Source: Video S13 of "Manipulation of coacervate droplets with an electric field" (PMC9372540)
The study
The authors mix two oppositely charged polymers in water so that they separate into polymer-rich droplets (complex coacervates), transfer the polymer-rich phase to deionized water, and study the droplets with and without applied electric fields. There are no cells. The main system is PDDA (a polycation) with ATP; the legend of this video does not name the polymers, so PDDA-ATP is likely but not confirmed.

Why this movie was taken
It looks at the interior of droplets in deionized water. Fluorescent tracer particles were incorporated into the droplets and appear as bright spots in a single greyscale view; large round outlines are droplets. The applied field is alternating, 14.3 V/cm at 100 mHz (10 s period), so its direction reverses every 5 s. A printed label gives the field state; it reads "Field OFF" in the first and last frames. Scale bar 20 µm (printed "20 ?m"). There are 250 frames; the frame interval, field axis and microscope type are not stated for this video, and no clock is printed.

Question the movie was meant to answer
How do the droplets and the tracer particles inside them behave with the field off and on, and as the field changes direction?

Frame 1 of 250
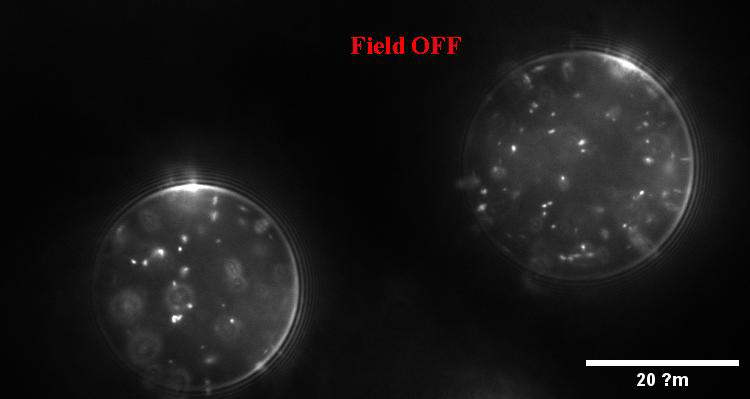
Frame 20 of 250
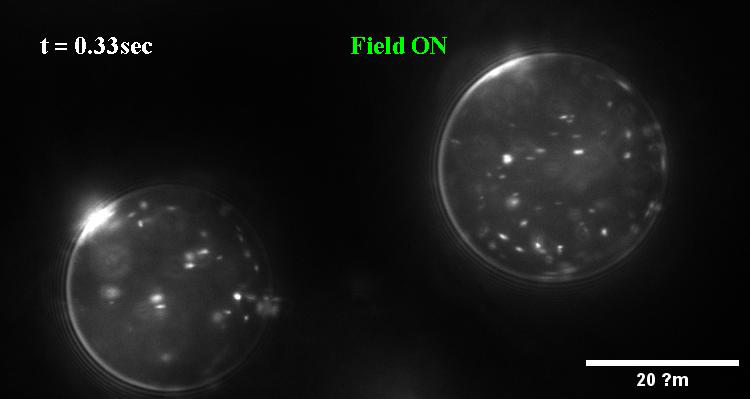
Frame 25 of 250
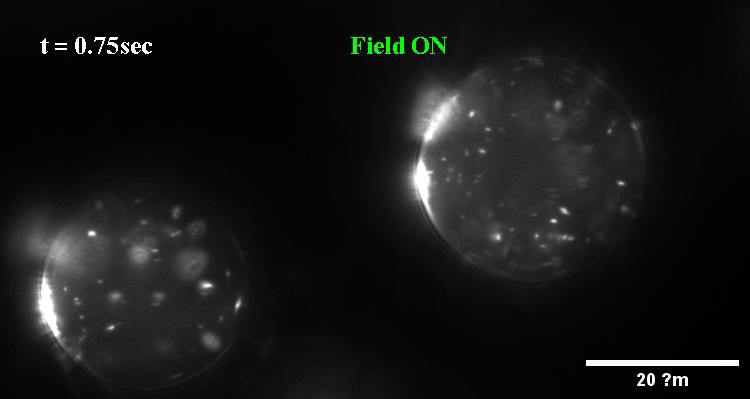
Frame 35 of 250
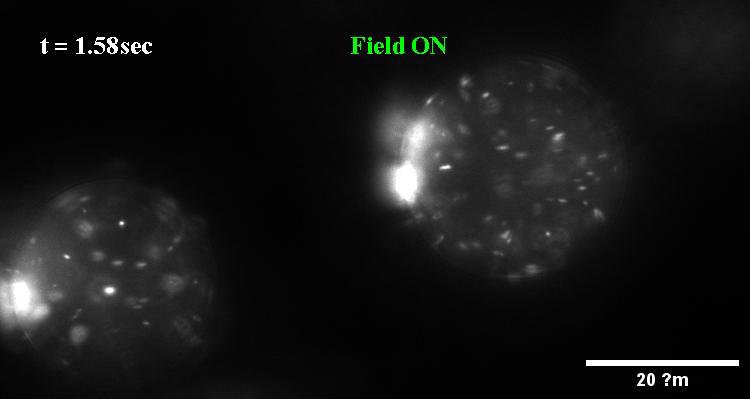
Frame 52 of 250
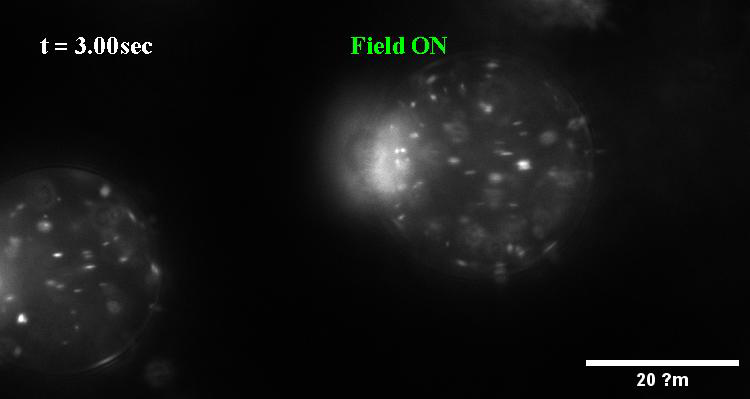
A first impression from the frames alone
The field-off starting state is already polarised, as if it remembers earlier driving. Seen: in frames 1-15 both droplets carry a thin, smooth bright rim over roughly the same side, with a brighter patch at its upper end, while the opposite rim is nearly dark. By frame 20 the bright arc lies on the other side of both. The state at frame 250 looks like an earlier stage of the starting one. Inference: the arc may be a finite-area interfacial film relaxed into a Janus-like cap after an unrecorded field exposure, and not spread over the whole surface. The notes left tracer, dye and refraction open; the jump between sides argues against fixed refraction.

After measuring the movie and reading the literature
One-sided surface film before the field starts
Before the field is turned on, a bright layer covers only about half of the visible edge of both polymer droplets; the field sweeps it to the front of the moving droplet, and after the field is labelled off it spreads back, but no never-exposed droplet is shown, so 'memory' of earlier driving is untested.

First, what cannot be tested here. The memory claim needs a droplet that never saw a field, or a recorded earlier exposure. Neither exists in this movie or the four others opened.

The observation itself holds in 2 of 2 droplets. Before switch-on a bright arc lies on the right of the rim, three to four times brighter than the opposite side, covering about 215 and 175 degrees of the outline. It is almost at rest for the 15-16 off frames, with a small brightness change in the left droplet. The reported jump is a slide: in both droplets the bright patch runs along the rim to the left pole while fainter material passes top and bottom. This rules out fixed refraction or illumination and shows mobile fluorescent material at or beside the interface.

With the field on, rim features move toward the leading pole in 14 of 14 estimable sector-phases, at about 10-13 degrees per frame (one at the search limit, correlations moderate). Bright material compacts there wherever that pole is visible. This fits the SI statement that core flow opposes droplet motion, though my own core tracking with the field on failed.

After "Field OFF" the lobes part in both droplets. Rim features move back from the pole in 3 of 3 estimable sectors, and core tracers move toward it in 2 of 2 droplets. These two droplets drift forward while one small object moves slightly backward; a cropped third droplet shows no clear forward drift. Release of a compressed layer could cause this, and so could electrode discharge or wall flow. With one switch-off event and ten frames I cannot choose firmly.

The starting arc may be a late stage of such relaxation after rightward driving. For: same side in both droplets, and a similar one-sided spread at the end. Against: the starting patch sits well off the field axis, the final lobes do not, and the end frames stop short of the starting form. Native one-sidedness stays possible. Finite coverage and composition were not measured.

The source text, SI captions and S13 legend that I read do not mention the layer; figure images were not opened. The nearest opened paper gathers particle films on oil drops by field-driven flow and describes their fate after field-off. This is therefore a new case of a known kind, limited to two droplets in one movie.

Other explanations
- Fixed illumination or refraction. For: both droplets bright on one side, edge fringes. Against: continuous slide to the other side in 2 of 2 droplets. Probability 0.03.
- Native one-sidedness from adsorption, sedimentation or preparation. For: no unexposed droplet shown; patch off the field axis in 2 of 2. Against: same side in both, and frames 240-250 go toward a similar one-sided arc. Probability 0.3.
- Residual electrode voltage or electro-osmosis near the glass as the cause of, or a contributor to, off-phase motion. For: 'Field OFF' is only a label; a small backward step at frames 238-240; the droplets rest near a wall; the third droplet does not clearly follow. Against: a simple reversed field should move droplets backward with the rim flow, as in the driven phases measured, but 2 of 2 go forward. Probability 0.45.
- Bulk stream as cause of the forward drift. Against: 1 of 1 small object moves the other way; weak evidence, n=1. Probability 0.1.
- Rigid solid skin. Against: rim features slide. Probability 0.03; jamming on compression stays open.
- Layer outside rather than inside the interface: not resolved by wide-field images.

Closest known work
NEAREST OPENED: PMC5510736 (passages read). EHD flow gathers particles into films on oil drops; after field-off the film disintegrates, fragments or stays. Same: flow-gathered interfacial layer and its fate when released. Different: oil in oil, and in the passages read no drifting droplet or reversed internal flow. What is left as new: collection at the leading pole of a translating coacervate droplet, a one-sided resting arc, and the off-phase backflow.
- PMC9372540 (source, opened in part): driven flow only.
- PMC5507009 (passages read): particles moved to poles or equator of oil drops by DEP or EHD; mentions Janus shells.
- PMC4756681 (passages read): coacervates in fields; no such layer in those passages.
- PMC11053090 (passages read): mobile condensate interface, size-dependent mobility, protein at surface; no cap in those passages.
- PMC13624651 (abstract only, not opened): laser-driven particle-capped droplets.
Rozynek 2014 (Janus and patchy capsules) is cited by these papers; my search did not return it, so it was not read.

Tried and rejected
- Tracer tracking with the field on failed (13-94 matches, core means near zero), so it does not independently confirm the SI core flow. Rim correlation was used instead.
- First debris track locked onto the scale bar; redone.
- Third droplet: cropped, edge 11-19-9 px, not supportive of a common forward drift.
- The apparent flip of the arc is a slide along the rim.
- Mass balance of the layer was not attempted (saturation, defocus).
- Off-phase speeds are given per frame, not per second, because no clock is printed then.

